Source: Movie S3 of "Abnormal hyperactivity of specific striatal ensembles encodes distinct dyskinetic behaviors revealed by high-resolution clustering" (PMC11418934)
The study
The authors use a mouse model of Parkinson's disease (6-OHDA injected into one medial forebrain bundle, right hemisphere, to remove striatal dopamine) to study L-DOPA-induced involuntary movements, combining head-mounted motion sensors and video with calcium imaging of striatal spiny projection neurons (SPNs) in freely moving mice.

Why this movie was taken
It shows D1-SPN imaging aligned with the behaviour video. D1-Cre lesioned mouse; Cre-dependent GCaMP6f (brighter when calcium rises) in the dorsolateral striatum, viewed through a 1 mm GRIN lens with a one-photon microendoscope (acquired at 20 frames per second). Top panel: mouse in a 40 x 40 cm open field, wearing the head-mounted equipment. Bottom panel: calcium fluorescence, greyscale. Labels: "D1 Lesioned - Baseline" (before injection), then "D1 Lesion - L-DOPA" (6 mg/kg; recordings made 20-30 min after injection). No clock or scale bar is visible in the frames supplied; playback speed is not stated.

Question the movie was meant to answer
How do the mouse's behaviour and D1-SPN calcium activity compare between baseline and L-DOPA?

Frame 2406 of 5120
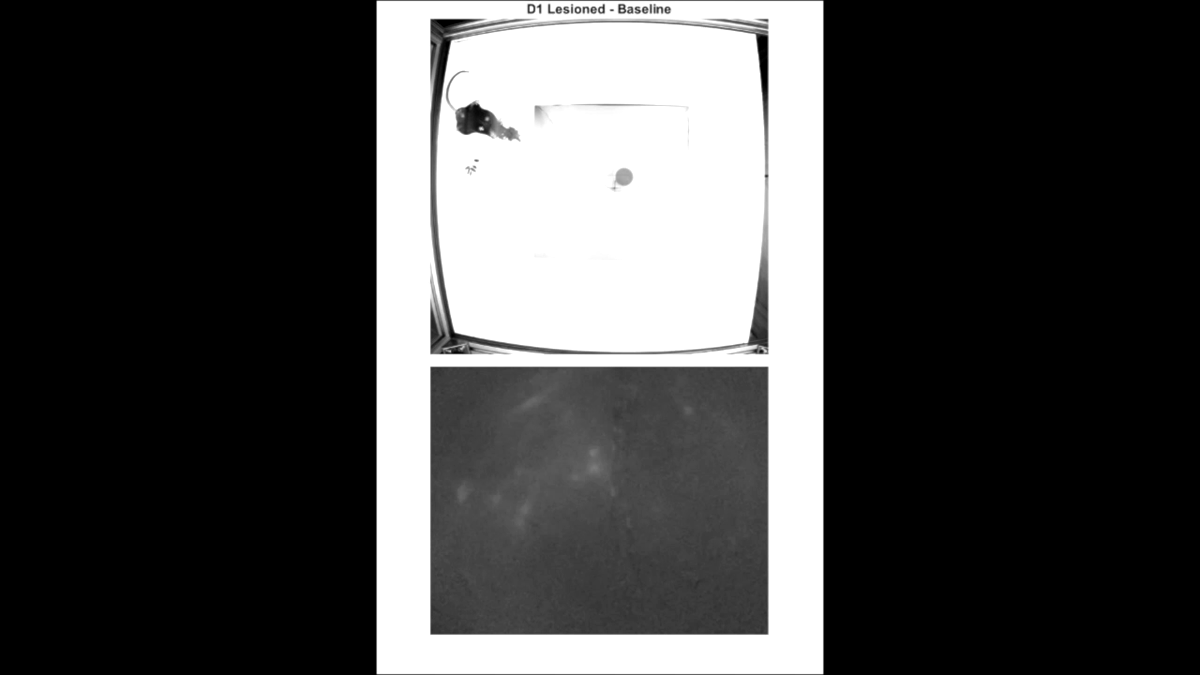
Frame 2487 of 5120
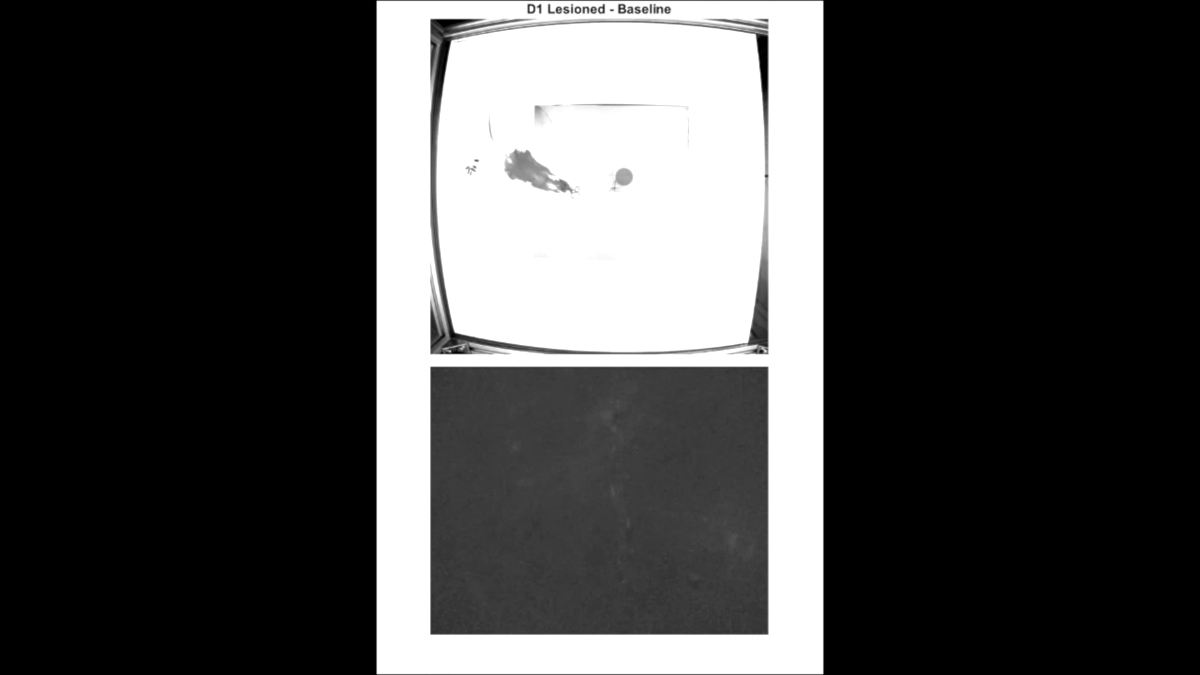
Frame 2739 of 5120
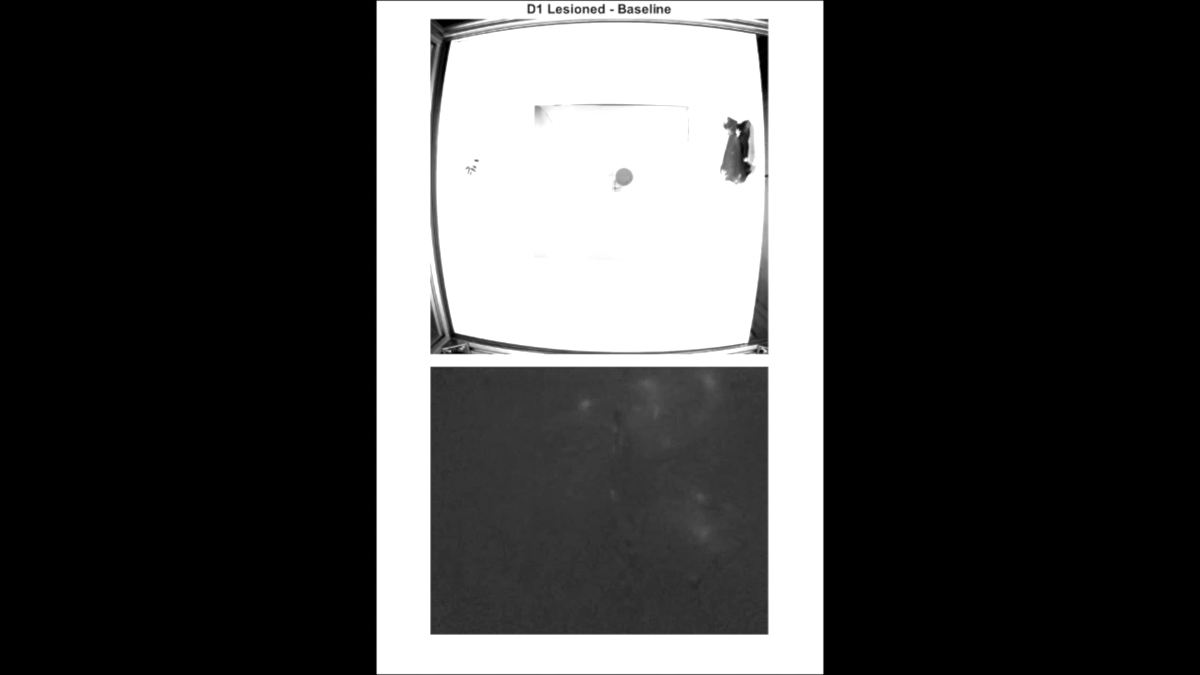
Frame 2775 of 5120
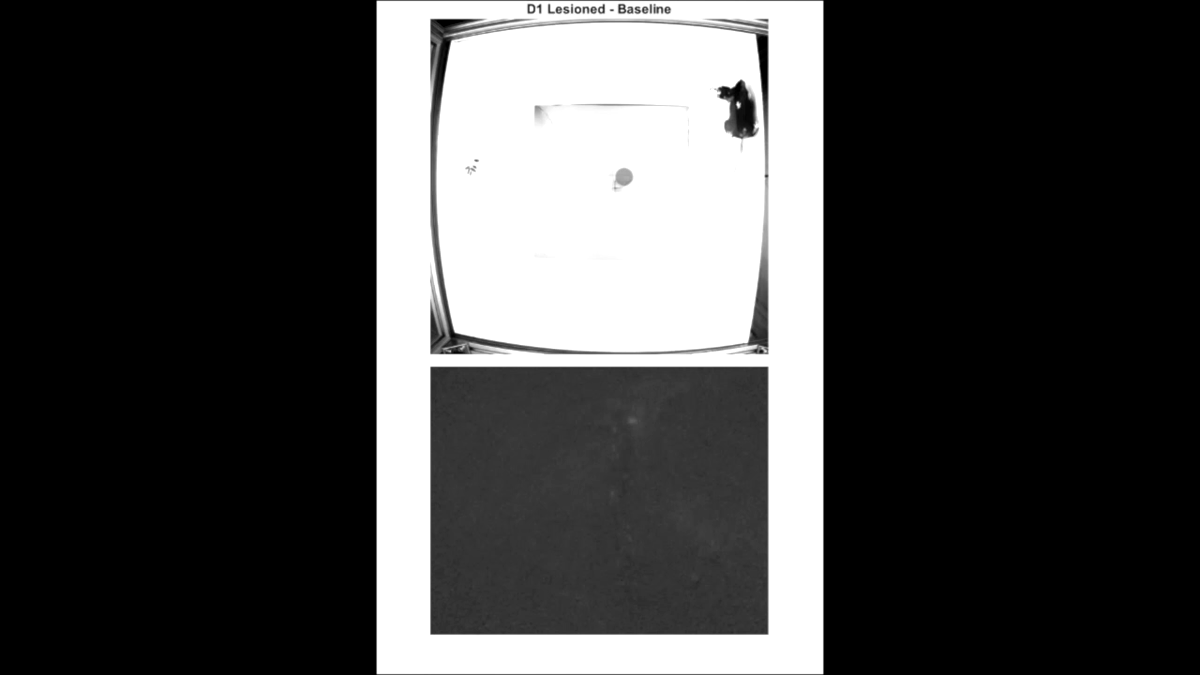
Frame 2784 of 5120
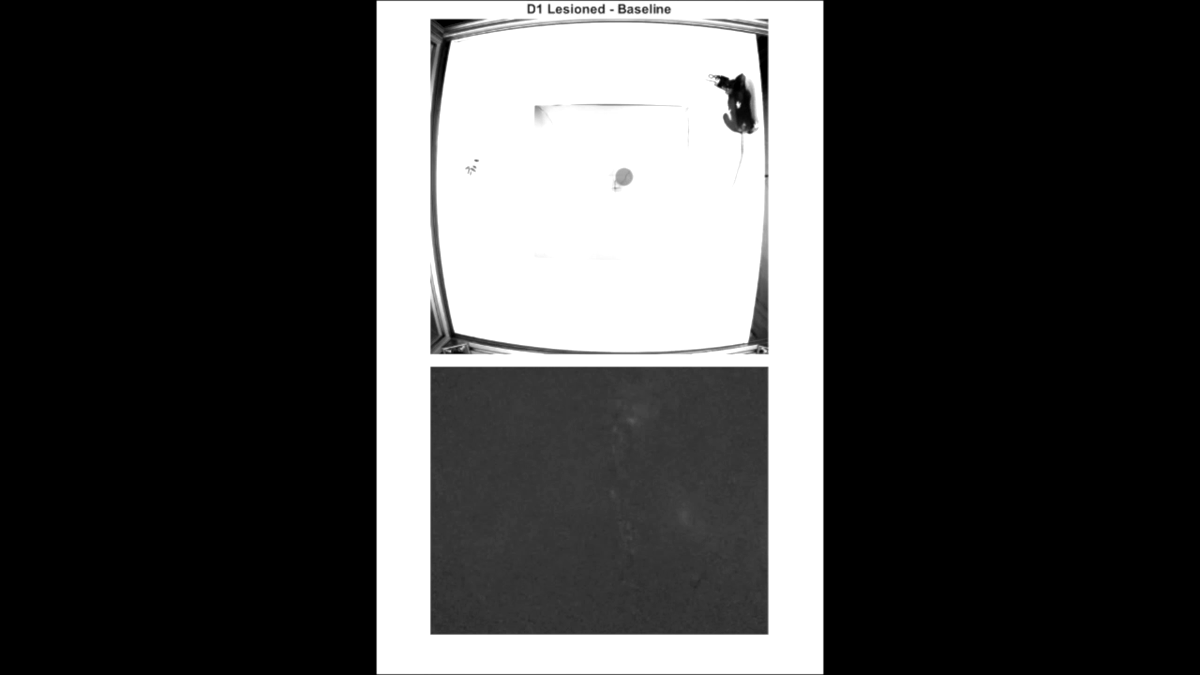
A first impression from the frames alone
L-DOPA raises how often D1-SPN bursts occur much more than how large they can become. Seen and measured in the notes: the largest baseline bursts light 3.3% of the field and the largest L-DOPA bursts 4.0%, while the median share rises from 0.3% to 1.2%. Frame 2406 at baseline is comparable in extent to 3351, 4611 or 4737 under the drug. Simple supersensitivity might be expected to enlarge each ensemble too. Inference: feedforward or lateral inhibition, or the size of the shared input volley, may cap how many cells fire together, while dopamine lowers the threshold for such an event.

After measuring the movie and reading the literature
L-DOPA multiplies bursts; no size ceiling shown
In one mouse, L-DOPA raised the average lit area of movement-promoting striatal cells about four-fold but the largest burst only about 1.6-fold, and overlapping copies of the undrugged activity give a similarly modest rise, so this movie gives no evidence of a cap on burst size, though it could not detect a soft one.

The needed tests of a burst-size ceiling, cell-level burst sizes across mice and silencing of local inhibition, cannot be run here. What follows describes one mouse, one epoch each side of the drug.

The observation is half right. L-DOPA raises the lit area of the D1-SPN field about ten-fold in the median and 4.3-fold in the mean, but 1.65-fold in the maximum, a gap seen at six of six thresholds. Yet maxima are not equal: 17 of 232 L-DOPA frames, in eight runs, exceed the baseline maximum, which occurs at 2161-2170 rather than 2404. Typical bursts grow too, from 0.78 to 1.92% (12 vs 32 bursts). Keeping the diffuse glow, maxima grow two- to three-fold at stricter thresholds.

A ceiling is not required. Summing time-shifted baseline traces until the mean matches, without a cap, predicts a maximum of 5.17% (3.98-7.63); 5.33% is seen. The observed maximum lies inside the prediction at six of six thresholds, for spot counts at two of two, and with the busier half of baseline as seed. Rare, clustered events already give a high baseline maximum, so overlapping more of them lifts the median more than the maximum. Active spots double (70 to 140 of 155) and events rise from 98 to 362.

Several results count against this reading. Large bursts are slightly more numerous than predicted (23 against 13-22). The brightest pixels rise from 93 to 172, beyond anything superposition can give, so some gain per cell is likely. In the D2 movie, where L-DOPA lowers activity, the same test fails at three of five thresholds; there single bright cells with dendrites dominate the area, so it neither repeats nor refutes the D1 result. And power is low: only a cap below about 1.2 times the baseline maximum would have shown. A soft cap therefore stays open, without evidence for it; inhibition was never measured.

The source paper already plots higher D1 event rates and more active D1 neurons (Figures 3C, 3E, S5C-D; also S6B, D) and argues that gross spatial organisation is kept. Maltese and colleagues (PMC8163504) report a ten-fold expansion of active direct-pathway cells on L-DOPA without significant change in frequency per active cell. What remains new is the maximum-versus-median comparison in one animal, which needs no new mechanism.

Verdict: a real, ordinary pattern; ceiling unsupported, soft version untested.

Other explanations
1) Ceiling set by inhibition or shared input (the reader's). A hard cap at the baseline maximum is excluded in this movie (8 runs above it). A soft cap is untested and not excluded; for it: 4 vs 23 large bursts with equal median peak and the failed D2 superposition. About 0.1-0.15. 2) Pure enlargement of each burst by the mean ratio at unchanged rate: predicts max 13.9, median 0.37 against 5.33, 0.89; rejected. 3) Uniform fluorescence gain: 2x matches mean, median and 90th percentile but predicts max 8.2, and median ROI event amplitude does not rise; against this rejection, the brightest pixels rise 1.8x. Alone about 0.05; as a contributor, likely. 4) More movement under L-DOPA: within moving frames lit area is still 0.32 vs 1.21% (threshold 100); minor. 5) Different display scaling between epochs: not excluded, about 0.1. Clipping rejected.

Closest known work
Nearest: PMC8163504 (Maltese 2021, eLife; opened, passages). Two-photon imaging in lesioned mice: L-DOPA expands active dSPNs about 10-fold, beyond pre-lesion size, with no significant change in transient frequency per active dSPN (p=0.10). Same: recruitment of more cells. Differs: their ensembles are session totals during treadmill running, not instantaneous bursts. Left as new here: only the instantaneous maximum-versus-median comparison, in one mouse, which needs no new mechanism. Source PMC11418934 (opened): higher rate and more active cells. PMC11482940 (opened, passages): proposes altered lateral inhibition enlarges D1 ensembles in dyskinesia, the opposite emphasis from a cap. PMC12844889 (opened, passages): dSPN co-activity can change without event rate. PMC8850470 (opened, passages): D1 photometry overactivity in dyskinetic rats. PMC4243567, PMC12080562, PMC6077202: search results only.

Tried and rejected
The reader's 3.3/4.0/0.3/1.2% could not be reproduced exactly (metric unstated); replaced by six thresholds and two background treatments. Pure size scaling and uniform gain rejected as sole causes. Hard cap at baseline maximum rejected. Clipping rejected. Independent cells rejected: co-active-count variance is 3.2x (baseline) and 2.8x (L-DOPA) that of shuffled ROIs. My own earlier claims withdrawn: that per-event brightness is unchanged (brightest pixels rise 93 to 172), and that the D2 movie supports a general statistical account (superposition fails at 3 of 5 thresholds; area dominated by single cells). The whole-frame shift estimate in a check was unstable (jumps of over 130 px) and is not used.

